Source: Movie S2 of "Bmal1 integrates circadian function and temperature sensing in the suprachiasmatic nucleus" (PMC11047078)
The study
The authors culture slices of the mouse suprachiasmatic nucleus (SCN), the master circadian clock of mammals, and image reporters for days to ask how temperature and the clock gene Bmal1 act on clock-controlled processes.

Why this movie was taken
It shows a slice with lowered neuronal Bmal1 ("neuro-Bmal1red": Bmal1 +/flox tissue given an AAV carrying Syn-Cre::GFP); a companion movie shows a wild-type slice. Two reporters are imaged together: Syn-jRCaMP1a, a fluorescent sensor of neuronal calcium, and Rbm3-Luc, luciferase bioluminescence reporting activity of the promoter of the cold-response gene Rbm3. The same field is shown twice, red on the left and magenta on the right. By analogy with Movie S1, left is probably calcium and right Rbm3-Luc, but this caption does not say. The chamber is held at 37°C for four days, lowered to 32°C, then returned to 37°C; temperature is printed top left. Frame interval is not stated for this movie. Scale bar 100 µm.

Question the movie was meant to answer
How are the two signals organised in space and time across the slice at each temperature?

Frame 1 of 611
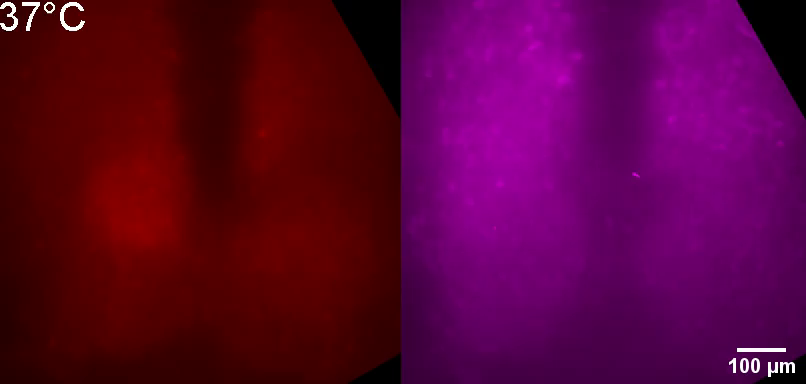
The suprachiasmatic nucleus is a paired hypothalamic clock, its two halves flanking the third ventricle, which appears here as the dark midline cleft. In each neuron, CLOCK:BMAL1 drives Per and Cry genes whose proteins later repress it, a loop of about 24 hours. Coupling between neurons normally keeps these loops in step, and in wild-type SCN slices neuronal calcium peaks around the middle of circadian day (PMC7341843). Here, Cre should delete the single floxed Bmal1 allele in transduced neurons, leaving one intact copy, so the clock is weakened rather than removed. Cooling will then test how Rbm3, a cold-induced gene for an RNA-binding protein, responds alongside calcium.

At 37°C, the calcium sensor (panel order as in Movie S1) is dim across most of the tissue, with a brighter, nearly round patch in one nucleus beside the lower ventricle and little in its partner. Uneven excitation light could make such a disc, as could unequal sensor expression, tissue depth or a phase difference, so it is not yet evidence of calcium-rich neurons. The Rbm3 promoter already appears active before cooling: its signal is diffuse on both sides of the ventricle, somewhat stronger in the nucleus holding the patch, with scattered brighter cells mostly toward the upper, presumably dorsal, tissue. Those cells need not be neurons. One frame cannot show rhythm or phase.

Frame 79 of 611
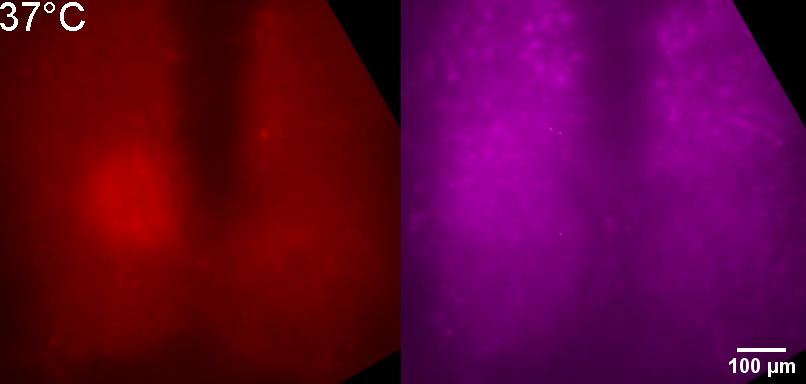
The neurons' calcium is rising and falling as a population while the chamber stays at 37°C, so the weakened clock still runs and keeps the two nuclei together. Calcium dips, peaks near frame 37, falls to a trough near frame 56 and is now close to a second high. Troughs just over 40 frames apart would be about 21 hours at the 30 minutes stated for Movie S1, which fits circadian cycling. Relative to its own level, the opposite nucleus swings about as much as the bright patch. This argues against a phase difference or a stronger rhythm there; sensor expression, depth or uneven excitation light is likelier.

One cell in the far wall of the ventricle is instead brightest in the intervening low, near frames 53-57, so it may follow another phase or have fired briefly.

The Rbm3 signal first falls over the whole field, including tissue outside the nuclei, within about 13 frames, which suggests luciferase settling after the start rather than the clock. It then rises and falls in both nuclei, cresting a few frames after calcium, so Rbm3 promoter activity seems to follow the clock without cooling. The scattered dorsal cells show little of this swing, suggesting a steadier source of expression outside it.

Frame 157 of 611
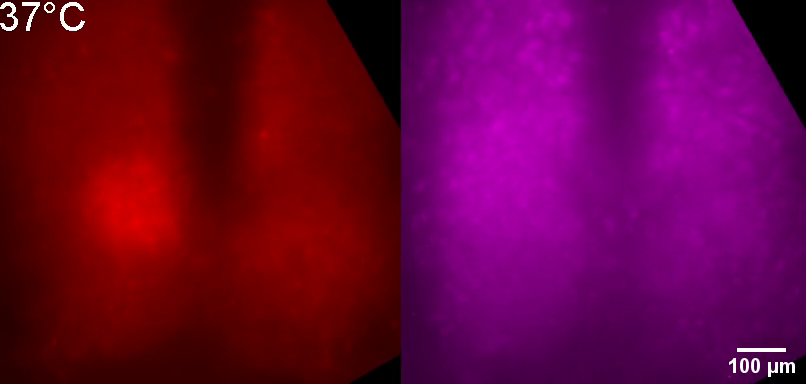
The neurons pass through another circadian cycle at 37°C, riding on a rising baseline. Calcium crests near frame 85, falls to a trough near 103, crests again near 137 and has slipped back slightly by now, so this is a completed peak rather than a sustained plateau. Successive crests are about 50 frames apart here, close to 25 hours at Movie S1's 30-minute interval; the rising baseline shifts them a little. Both nuclei swing together and by similar proportions of their own level. The swing is smaller than in the first cycle, so the rhythm is losing amplitude, although accumulating sensor could flatten it too.

The single cell across the ventricle brightens near frame 101 and again, weakly, near 149, both times around the population low. A repeat about one cycle apart supports a real rhythm in roughly opposite phase.

The Rbm3 signal also falls and rises, cresting near frames 91 and 139, a few frames after calcium, in broad zones of both nuclei that reach more dorsally than the bright calcium patch. Its promoter therefore appears to cycle with the clock or with neuronal activity, while the upward drift in both reporters may be partly technical.

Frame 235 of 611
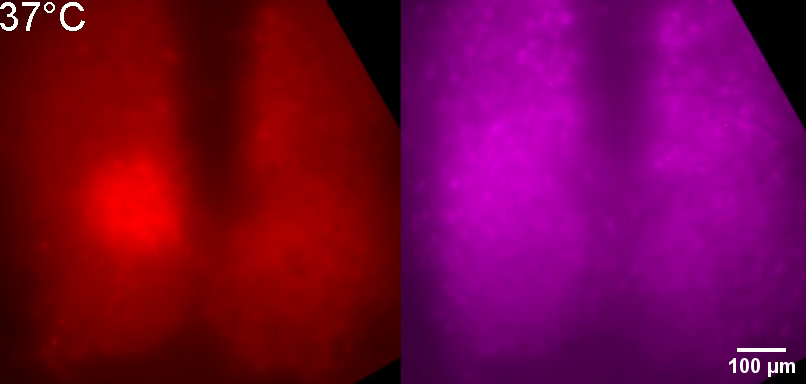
Neuronal calcium still cycles at 37°C, but the swing is now so shallow that the rising baseline nearly hides it. Calcium climbs to a shoulder near frame 180, flattens through a slight low near 200 and crests again near 229, keeping close to the earlier spacing. The peak height above the trend has fallen from about 12% of the signal in the first cycle to under 3%. Reduced Bmal1 could cause such damping, through weaker cellular loops or weaker coupling; accumulating sensor would also shrink the relative swing. Timing loosens slightly too: dorsal neurons in the nucleus without the bright patch now crest several frames before those of the other nucleus, although at first they peaked almost together. The single cell across the ventricle brightens only faintly near frame 190 and then fades.

The Rbm3 promoter keeps a matching shallow rhythm, with crests near frames 181 and 229, on its own upward drift. The drift also appears in tissue outside the nuclei, so it is weak evidence for rising promoter activity, whereas the shared circadian swing is better evidence of clock control. At 30 minutes per frame the warm stage would already be 4.9 days old, longer than the four days stated, so absolute times remain uncertain.

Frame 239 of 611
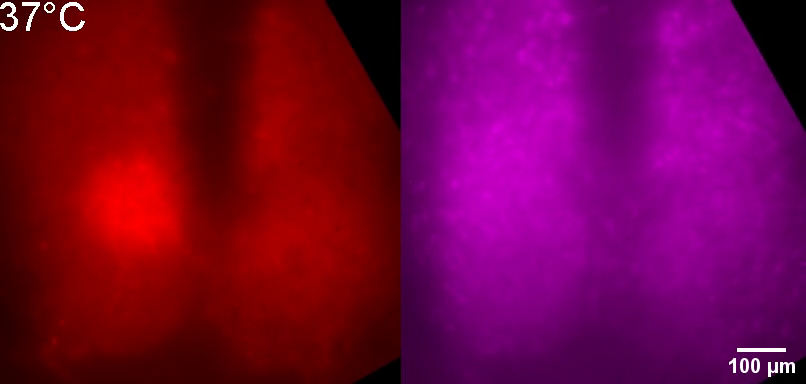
Neither neuronal calcium nor Rbm3 promoter activity changes clearly over these four frames at 37°C. Both nuclei hold the crest of their shallow calcium cycle, the bright patch stays as it was, and the Rbm3 signal keeps its broad spread over that nucleus and the tissue dorsal to the patch.

If images are 30 minutes apart, as in Movie S1, this interval lasts about 2 hours, a small part of a circadian cycle, so a plateau here neither supports nor weakens the idea of a damped rhythm. It does fit a slow daily baseline of calcium. SCN neurons also have calcium transients lasting seconds, known from other work, which this sampling would largely miss. The scattered cells with high Rbm3 signal keep their positions and relative brightness, which suggests stable differences in promoter activity between cells, and a slice that is not shifting or losing focus.

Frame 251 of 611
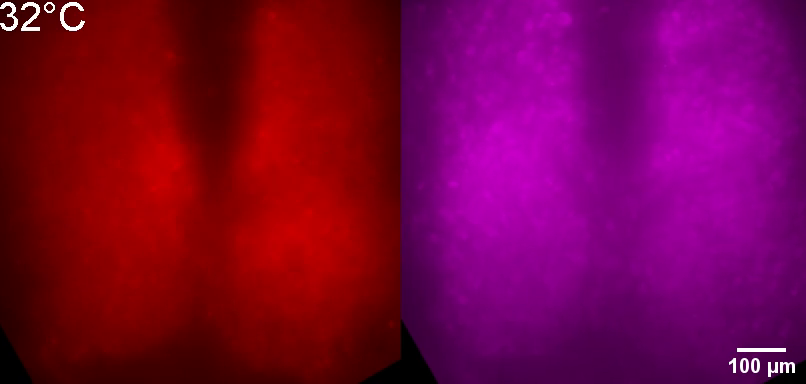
Cooling to 32°C coincides with repositioning of the slice, so this step says little about the neurons' calcium response. At the first 32°C frame the round bright patch has vanished, while a weaker round brightening appears across the ventricle, covering the empty cleft as well as tissue, and the field edges jump. The Rbm3 image, which needs no excitation light, shows neither change. The patch was therefore most probably a spot of stronger excitation light that moved relative to the tissue, not a group of calcium-rich neurons.

The calcium sensor signal is also lower everywhere, then recovers by about 40% in only a few hours and stops rising abruptly. Tissue outside the nuclei recovers almost as much, and the ventricle partly, so illumination or a temperature effect on the sensor explains this better than a coupled circadian upswing. A general calcium drop in the cold cannot be excluded.

The Rbm3 promoter shows no surge: its signal becomes slightly more even between the halves, then holds nearly steady. Cold induction of Rbm3 acts largely through skipping of a poison exon that otherwise destroys the mRNA (PMC10350819), which a promoter reporter would probably miss. Luciferase activity also depends on temperature, so levels across the switch are hard to compare.

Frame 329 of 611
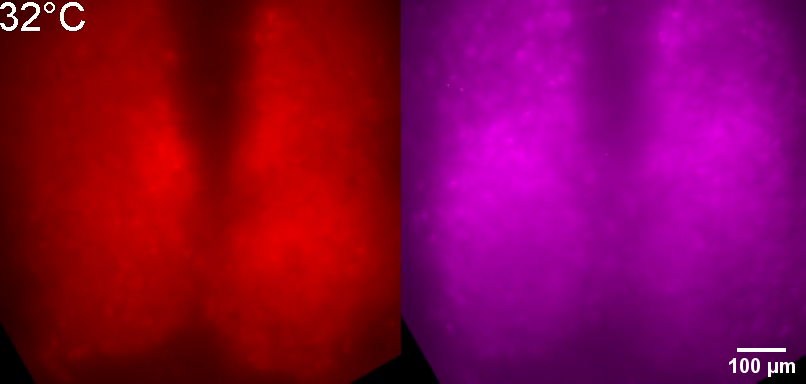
Neurons in both nuclei keep a circadian calcium rhythm at 32°C, but it is faint and its regions no longer peak together. The calcium signal rises by about 14% overall, with shallow waves on that slope of roughly 1% of the signal. Their spacing stays near 47 frames, about a day at Movie S1's 30-minute interval, so the clock's period looks little changed by cooling. The dorsal part of the nucleus that carried the bright patch crests near frame 300, its partner's dorsal part near 308, and the ventral tissue along the midline near 313-318. In the warm these groups were mostly within a few frames of one another. Weaker coupling between dorsal and ventral neurons would explain this gap of up to 8-9 hours, although a rhythm so small is timed less surely. The steady rise outside the nuclei too suggests that sensor build-up or drift makes up much of the trend.

The Rbm3 promoter also cycles weakly, mainly in the dorsal zones of the two nuclei, with little rhythm ventrally. Its level climbs at about the same rate as before cooling, including in tissue outside the SCN, so the climb alone does not demonstrate cold induction. Brightness beside the ventricle partly reflects the displaced excitation light, so calcium foci and Rbm3 zones cannot be compared cell for cell.

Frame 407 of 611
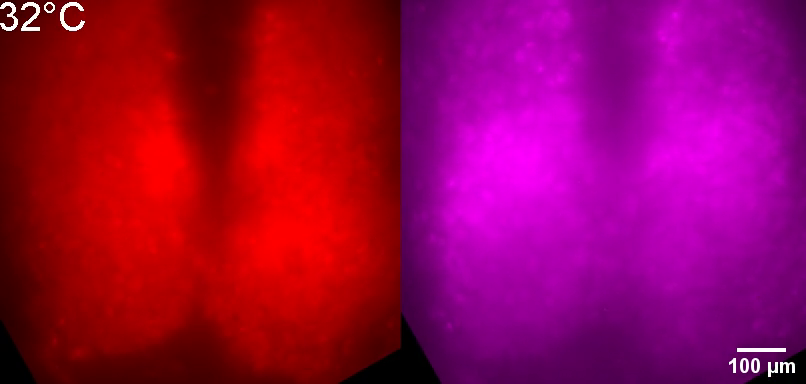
Neurons in both nuclei keep their shallow calcium rhythm at 32°C, and the regional mismatch persists through a further cycle and a half. Calcium in the dorsal parts of the nuclei crests near frames 347-355 and 395-405, while ventral tissue beside the midline crests later, near 359-365 and 409-413. The same order in successive cycles argues for a stable phase gap within the network rather than free drift or noise. No moving front is obvious by eye, because the swing is small beside the trend.

The overall calcium signal rises about another 16%, and tissue outside the nuclei rises almost as much, so sensor build-up or slow adaptation probably dominates the climb. The foci intensify where they already were, and display saturation begins to hide any peak within the one beside the ventricle.

The Rbm3 signal rises in steps because a weak daily rhythm rides on its drift: crests near frames 355 and 405 flank a pause near 375-380. This is clearest in the dorsal zones, and both nuclei take part. The scattered dorsal cells change less. Sustained cold induction would fit the trend, though slow luciferase accumulation could do the same.

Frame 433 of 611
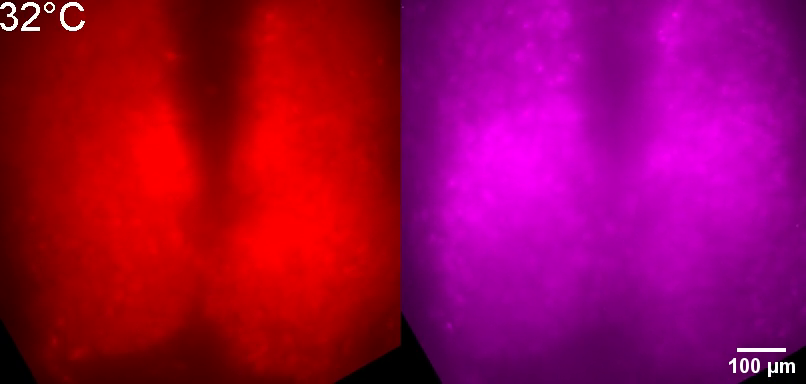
Neurons in both nuclei continue the calcium climb at 32°C only modestly, while Rbm3 promoter activity has nearly levelled off. In the dorsal part of one nucleus calcium pauses just after its crest near frame 405, while ventral midline tissue rises later, to about 421, before flattening. This keeps the dorsal-before-ventral order. The bright foci widen a little at their edges, but they are now saturated, so a peak inside them would be hidden.

At Movie S1's 30-minute interval this is about 13 hours, roughly half a circadian cycle.

The Rbm3 signal keeps its broad lateral and dorsal zones, with only small changes. Its pause falls where its weak rhythm should be declining, after the crest near frame 405, and resembles the pause one cycle earlier. A daily low is therefore a better explanation than a plateau of cold induction, although a slowing rise cannot be excluded. Calcium still climbing in some regions meanwhile suggests that the two reporters do not share one drift.

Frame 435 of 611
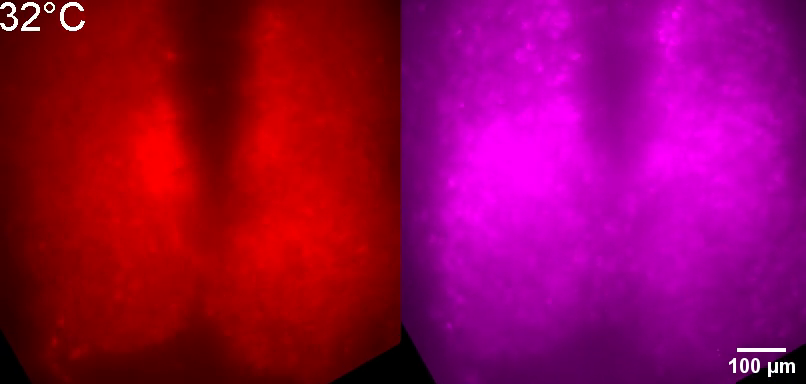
The slice was disturbed or re-imaged here, and neither reporter's jump is likely to be a cellular response. Within two frames, about an hour at Movie S1's interval, the calcium sensor signal drops by roughly 12% across both nuclei, the surrounding tissue and the ventricle alike. Neurons cannot produce such a uniform loss in the empty cleft, so excitation light or focus changed. The focus beside the ventricle barely dims, probably because the spot of stronger excitation shifted slightly toward it as the field edges moved. Cells look sharper in both panels, which supports refocusing.

The Rbm3 signal rises by about 5% in the broad zones of both nuclei and also in the scattered dorsal cells, which had changed little before. So sudden and widespread a step is too fast for new transcription and luciferase build-up alone. Altered luciferase chemistry, such as substrate supply or a temperature change not yet printed, or refocusing, is likelier.

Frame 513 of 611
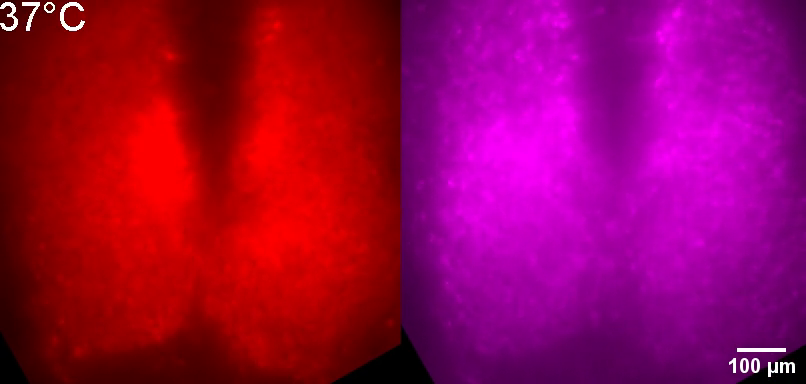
Rewarming sends the two reporters in opposite directions: Rbm3 promoter activity declines while neuronal calcium climbs. The Rbm3 signal stays high until about frame 460, then falls by roughly 7% over the broad zones of both nuclei, with a small shoulder near 500. The scattered dorsal cells remain distinct. A slow loss fits withdrawal of a cold drive as existing luciferase is degraded, although substrate depletion or the enzyme's own response to warmth could contribute, and the shoulder fits the weak daily rhythm continuing.

The neurons of both nuclei raise calcium and then crest, dorsal parts near frame 490 and ventral midline tissue later, near 497-509. At Movie S1's 30-minute interval this stretch lasts about 39 hours. The dorsal-before-ventral gap seen in the cold is therefore not immediately closed by warmth, though part of the early climb may be recovery from the disturbance at frame 435, and saturation hides the focus beside the ventricle. The opposite trends argue against one shared drift, and against calcium simply driving Rbm3.

The abrupt step at frame 435 now looks likely to mark the warming itself or its handling, just ahead of the printed label.

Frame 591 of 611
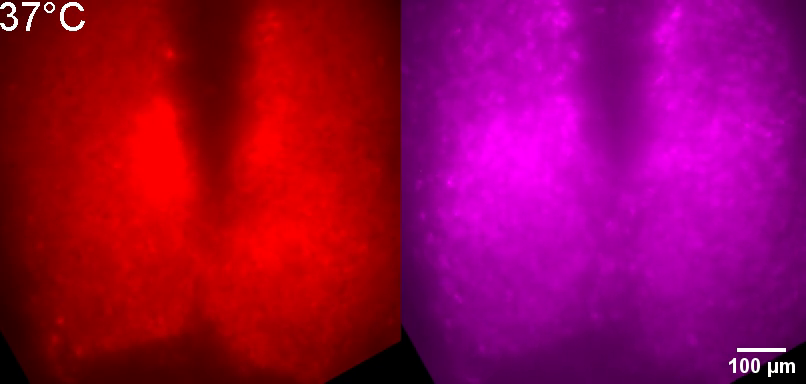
Neuronal calcium stops climbing at 37°C and runs through a shallow circadian cycle on a high plateau, and the Rbm3 promoter joins it. Calcium is slightly low near frame 519, crests near 545, reaches another trough near 575 and recovers by now, a swing of only 1-2% that is largest in the ventral tissue along the midline. The spacing is still about 48 frames, or 24 hours at Movie S1's interval. Saturation hides the focus beside the ventricle. With the upward drift gone, steady sensor build-up no longer explains the trend by itself.

The Rbm3 signal makes a small crest near frames 545-553, dips near 573 and strengthens again toward the end, most clearly over the broad central zone of the first nucleus. Its crest and trough fall close to those of the average calcium signal, so the late rise looks like the next upswing of a clock-driven promoter rather than a recovery out of step with calcium. A rise without cooling also weakens substrate depletion as the cause of the earlier decline. In one nucleus, dorsal calcium still leads ventral calcium by several hours.

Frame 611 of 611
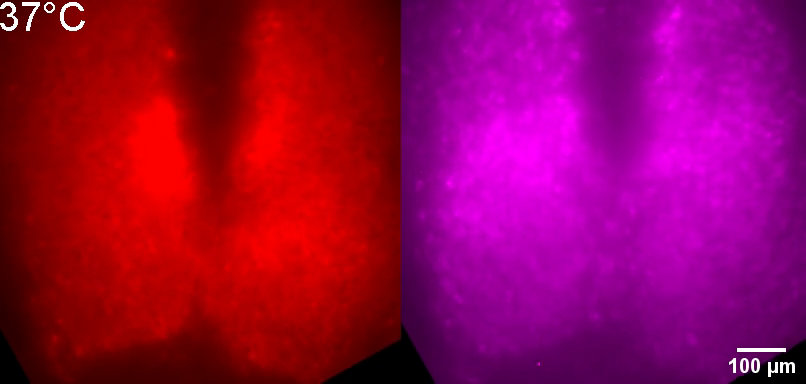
The neurons of both nuclei hold calcium near its 37°C plateau through the last frames, easing down about 1% on average, while Rbm3 promoter activity reaches the top of its recovery and levels. Calcium in most tissue crested near frame 591, but ventral tissue beside the midline in the first nucleus does so near 603, so regional timing there still differs slightly. The Rbm3 signal crests near 597-603 and remains strongest in the broad central zone of the first nucleus.

At Movie S1's 30-minute interval this is about 10 hours, long enough to show that the Rbm3 rebound was not flicker. Its levelling one cycle after the crest near frame 549 fits a weak circadian rhythm, although the change is only about 1%. The bright calcium focus beside the ventricle is saturated and partly reflects uneven excitation light, so its mismatch with the broader Rbm3 zones is poor evidence that calcium fails to set Rbm3 promoter activity. Whether reduced Bmal1 flattened the rhythms needs the wild-type slice.

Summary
SCN neurons keep time with a CLOCK:BMAL1 loop and normally stay in step through coupling. Here neuronal Bmal1 should be lowered, not removed. Both reporters cycle about every 47-48 frames: 24 hours at the 30-minute interval stated for Movie S1. The warm stage would then last five days; the stated four would imply a 19-hour clock, so absolute times are uncertain.

At 37°C (frames 1-239), calcium in both nuclei rose and fell together through about five cycles, with Rbm3 promoter activity cresting a few frames later. The swing damped before any cooling, from about 12% to under 3% of the calcium signal, on rising baselines.

At 32°C (241-435), a weak rhythm of similar period continued, but calcium in dorsal parts of the nuclei crested up to 18 frames before ventral midline tissue. Rbm3 rhythm persisted mainly dorsally. Both baselines kept rising.

Back at 37°C (to frame 611), Rbm3 signal fell about 7%, then cycled weakly, while calcium climbed to a plateau with shallow cycles. Jumps at 241 and 435 mark repositioning or handling.

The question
In the warm, calcium phase was nearly uniform across both nuclei early on, loosening slightly as the rhythm damped. In the cold, period held but regional timing split, and agreement of calcium phase fell from 0.82 to 0.50 (1 is perfect synchrony). Rewarming did not restore it (0.52), although the gap narrowed in one nucleus. Rbm3 fell from 0.90 to 0.66, then 0.72. A smaller rhythm lowers such scores too, but the dorsal-to-ventral order repeated in successive cycles. In other wild-type slices calcium waves also cross the SCN from dorsomedial to ventral (PMC7341843), so the cold may exaggerate a normal sequence.

The wild-type companion kept phase agreement of 0.97 or more in both reporters at every temperature, with calcium swings of 12-14%. This supports reduced Bmal1 making the circuit's organisation temperature-sensitive, from one slice each. The Rbm3 climb in the cold was no faster than before cooling, so it does not itself show cold induction; the later fall on rewarming fits it better, though luciferase chemistry may contribute.

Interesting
1. Neurons in both walls of the ventricle cycled nearly opposite to the rest at 37°C, one cell brightening near frames 57, 101 and 149. They may be a poorly coupled group, perhaps through mosaic Cre. Moderately sure; compare GFP-positive with GFP-negative neurons.

2. The round "calcium-rich" patch was probably uneven excitation light: it moved at frame 241, partly onto the empty ventricle, and only in the fluorescence image. Its relative rhythm matched its partner's. Fairly sure; a flat-field image would settle it.

3. Scattered dorsal cells kept high Rbm3 signal with little daily rhythm through warm and cold. They may be non-neuronal cells outside the clock's control. Moderately sure of the pattern, not of identity; stain afterwards for neuronal, glial and ependymal markers.

